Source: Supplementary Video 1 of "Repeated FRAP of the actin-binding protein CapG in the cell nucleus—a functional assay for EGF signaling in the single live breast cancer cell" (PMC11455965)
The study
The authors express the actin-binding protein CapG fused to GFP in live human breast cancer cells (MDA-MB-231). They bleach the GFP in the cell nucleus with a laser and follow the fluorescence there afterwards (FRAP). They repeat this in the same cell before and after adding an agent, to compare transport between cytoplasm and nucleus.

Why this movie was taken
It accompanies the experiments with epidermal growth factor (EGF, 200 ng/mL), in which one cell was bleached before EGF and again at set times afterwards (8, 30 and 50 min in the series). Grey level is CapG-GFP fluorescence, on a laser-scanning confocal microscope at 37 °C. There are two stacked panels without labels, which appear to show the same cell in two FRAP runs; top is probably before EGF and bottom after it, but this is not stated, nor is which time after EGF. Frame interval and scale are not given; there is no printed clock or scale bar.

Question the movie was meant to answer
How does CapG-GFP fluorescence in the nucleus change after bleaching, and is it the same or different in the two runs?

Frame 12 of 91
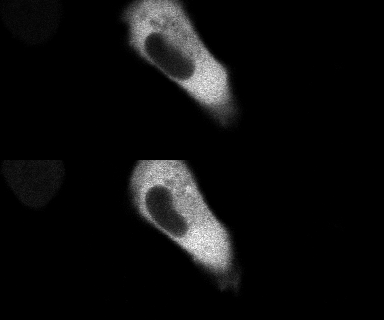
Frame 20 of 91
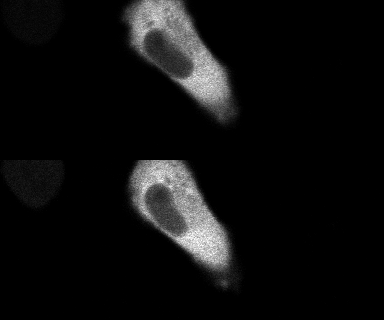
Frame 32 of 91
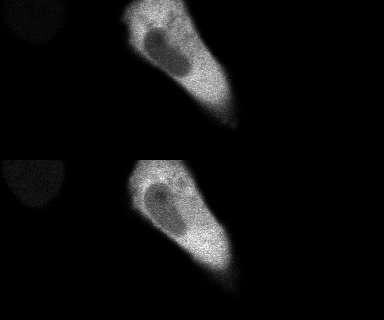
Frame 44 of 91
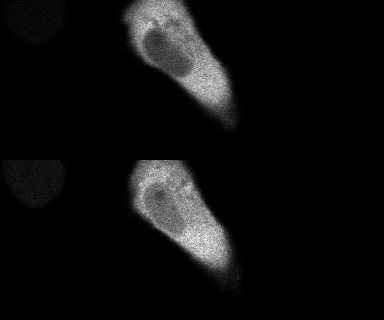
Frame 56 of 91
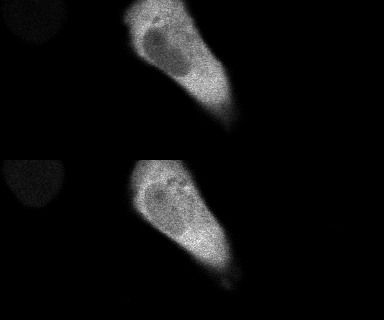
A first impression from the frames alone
Exchange speed differs at least twofold while the resting nucleus-to-cytoplasm balance stays the same. Seen: both nuclei match the neighbouring cytoplasm before bleaching and fall to about a fifth. The bottom nucleus then reaches about 0.7 of that cytoplasm by frame 44 and about 1.0 by frame 91, against about 0.5 and 0.8 in the top run. Known: in a two-way exchange, resting balance reflects the import/export ratio, and FRAP speed reflects their combined rate. Inference: import and export rise together, as with a more permeable envelope or release of CapG from a slow complex that limits both directions, rather than import alone. A difference between runs is what the study was looking for; its apparent symmetry is the less expected part. Run order, EGF and common timing are not stated, and this is one cell.

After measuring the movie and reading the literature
EGF speeds CapG nuclear exchange, balance nearly unchanged
In the one cell filmed, CapG protein refills the bleached nucleus about twice as fast after the growth factor EGF while its resting split between nucleus and cytoplasm stays nearly the same, which the paper already reports and explains as faster import and export.

CapG spreads evenly through nucleus and cytoplasm, and a bleached nucleus refills over minutes, so crossing the nuclear envelope is the slow step. The reader noticed that the two runs refill at different speeds from the same starting balance. In the one cell filmed this is true. Before bleaching, the nucleus stands at 0.93 and 0.94 of the cytoplasmic ring; it falls to about 0.2 in both runs, and by frame 44 has returned to 0.47 above and 0.66 below. Exchange is 2.1- to 2.8-fold faster below with every cytoplasm mask tried. A dim unbleached neighbour does not fade, so imaging bleaching is not the cause. The resting balance is the same only to within about 8%, depending on where the cytoplasm is sampled.

The important test, measuring export, was not made and cannot be made here. If import alone had doubled, the resting nucleus should hold about twice as much, and it does not. A rise in export is therefore inferred, not seen. My own fits leave room: export rises 1.5- to 2.3-fold by mask, and the simplest model, one constant rate and an unchanged balance, fits the lower run poorly with all five masks.

The paper already contains the argument. It plots the faster recovery for this cell (Fig. 1D,E), shows ratios unchanged by EGF (Supplemental Fig. 3), and says in the Fig. 3B legend that this likely reflects increased import and export. Not every cell responds: 4 of 10 in complete medium, 8 of 10 when starved. The reader's leakier envelope is weakened by the S70A mutant, nearly identical in size, in which 0 of 8 cells sped up, but no inert GFP was tested. Those cells also argue against bleaching damage, although no pair was bleached twice without EGF. The reader's slow complex resembles the paper's smaller hydrodynamic radius and is untested.

Two small points remain. The lower panel is probably mislabelled: the supplement says 30 minutes after EGF, but its recovery follows the published 8-minute curve, and the nucleus looks like the 8-minute row (read by eye). Whether exchange was still quickening in that run is undecided: three of five masks favour it, two favour a small shift in balance.

Nearest other work shows faster CapG shuttling in cancer than normal cells at equal distribution (PMC9561979) and linked YAP1 import and export (PMC6035388). The observation is real, but it is the paper's own conclusion.

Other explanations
1. General increase in envelope permeability (the reader's first suggestion): about 0.15. It predicts equal rises both ways. Against: S70A, nearly identical in size, 0/8. Not excluded without an inert GFP. 
2. Release from a slow complex, compaction or better carrier binding (the reader's second suggestion): compatible and untested. The paper lists reduced hydrodynamic radius, carrier binding and actin co-transport; nothing here chooses among them. 
3. Import alone rises: about 0.1. A doubled import should about double resting N/C; -3% to +8% is seen here and no change in the paper's cells. A modest import excess is allowed. 
4. Second bleach or phototoxicity: about 0.07. 6/10 and 2/10 non-responders and 0/16 S70A-containing cells were bleached twice and overlap, but all received EGF; no mock pair was found. 
5. Different frame interval per panel: about 0.03. Both panels match the published curves at 10 s per frame. 
6. Display, gain, drift or imaging bleaching: about 0.03. Scaling cancels in N/C and the neighbour does not fade.

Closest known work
PMC11455965 (opened; the source, and the nearest): same observation, same cell and same inference of increased import and export. Left as new: only a two-way rate fit, which does not settle export, and the probable panel label error. 
PMC9561979 (passages read): review stating faster CapG-GFP shuttling into MDA-MB-231 than MCF-12A nuclei with no apparent difference in resting distribution; cell lines compared, no EGF. 
PMC6035388 (passages read): YAP1 import and export rates correlate from cell to cell, read as envelopes more permissive in both directions; different protein, FLIP with modelling. 
PMC2843706 (passages read): EGFP-LC3 exchanges slowly both ways, measured by nuclear and cytoplasmic bleaching and attributed to large complexes; no growth factor. 
PMC6251892 (passages read): RhoA raises nuclear entry of TAZ but not of cargo with classic signals, a cargo-specific alternative to general pore opening; import was stressed, not constant balance.

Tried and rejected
Rejected as explanations: imaging bleaching (neighbour stable), drift, saturation (222 or fewer saturated pixels in sampled pre-bleach frames, 16 or fewer after) and unequal timing. 
Tried without a clear answer: separate import and export rates (mask-dependent); rising rate against shifted balance (3 of 5 masks against 2 of 5); detector gain from noise slope (uninformative, since variance/mean falls with brightness in both panels). Single-exponential fits with free plateau were unstable for the top run (time constant 743-1709 s by denominator), so they were not used for the fold change. 
Withdrawn from the first draft: 'balance equal within 1%' and a steady rise in rate. A check failed on a coding error and was rerun as a check. Searches for growth-factor acceleration of two-way exchange at constant balance found only the source paper as a direct match.

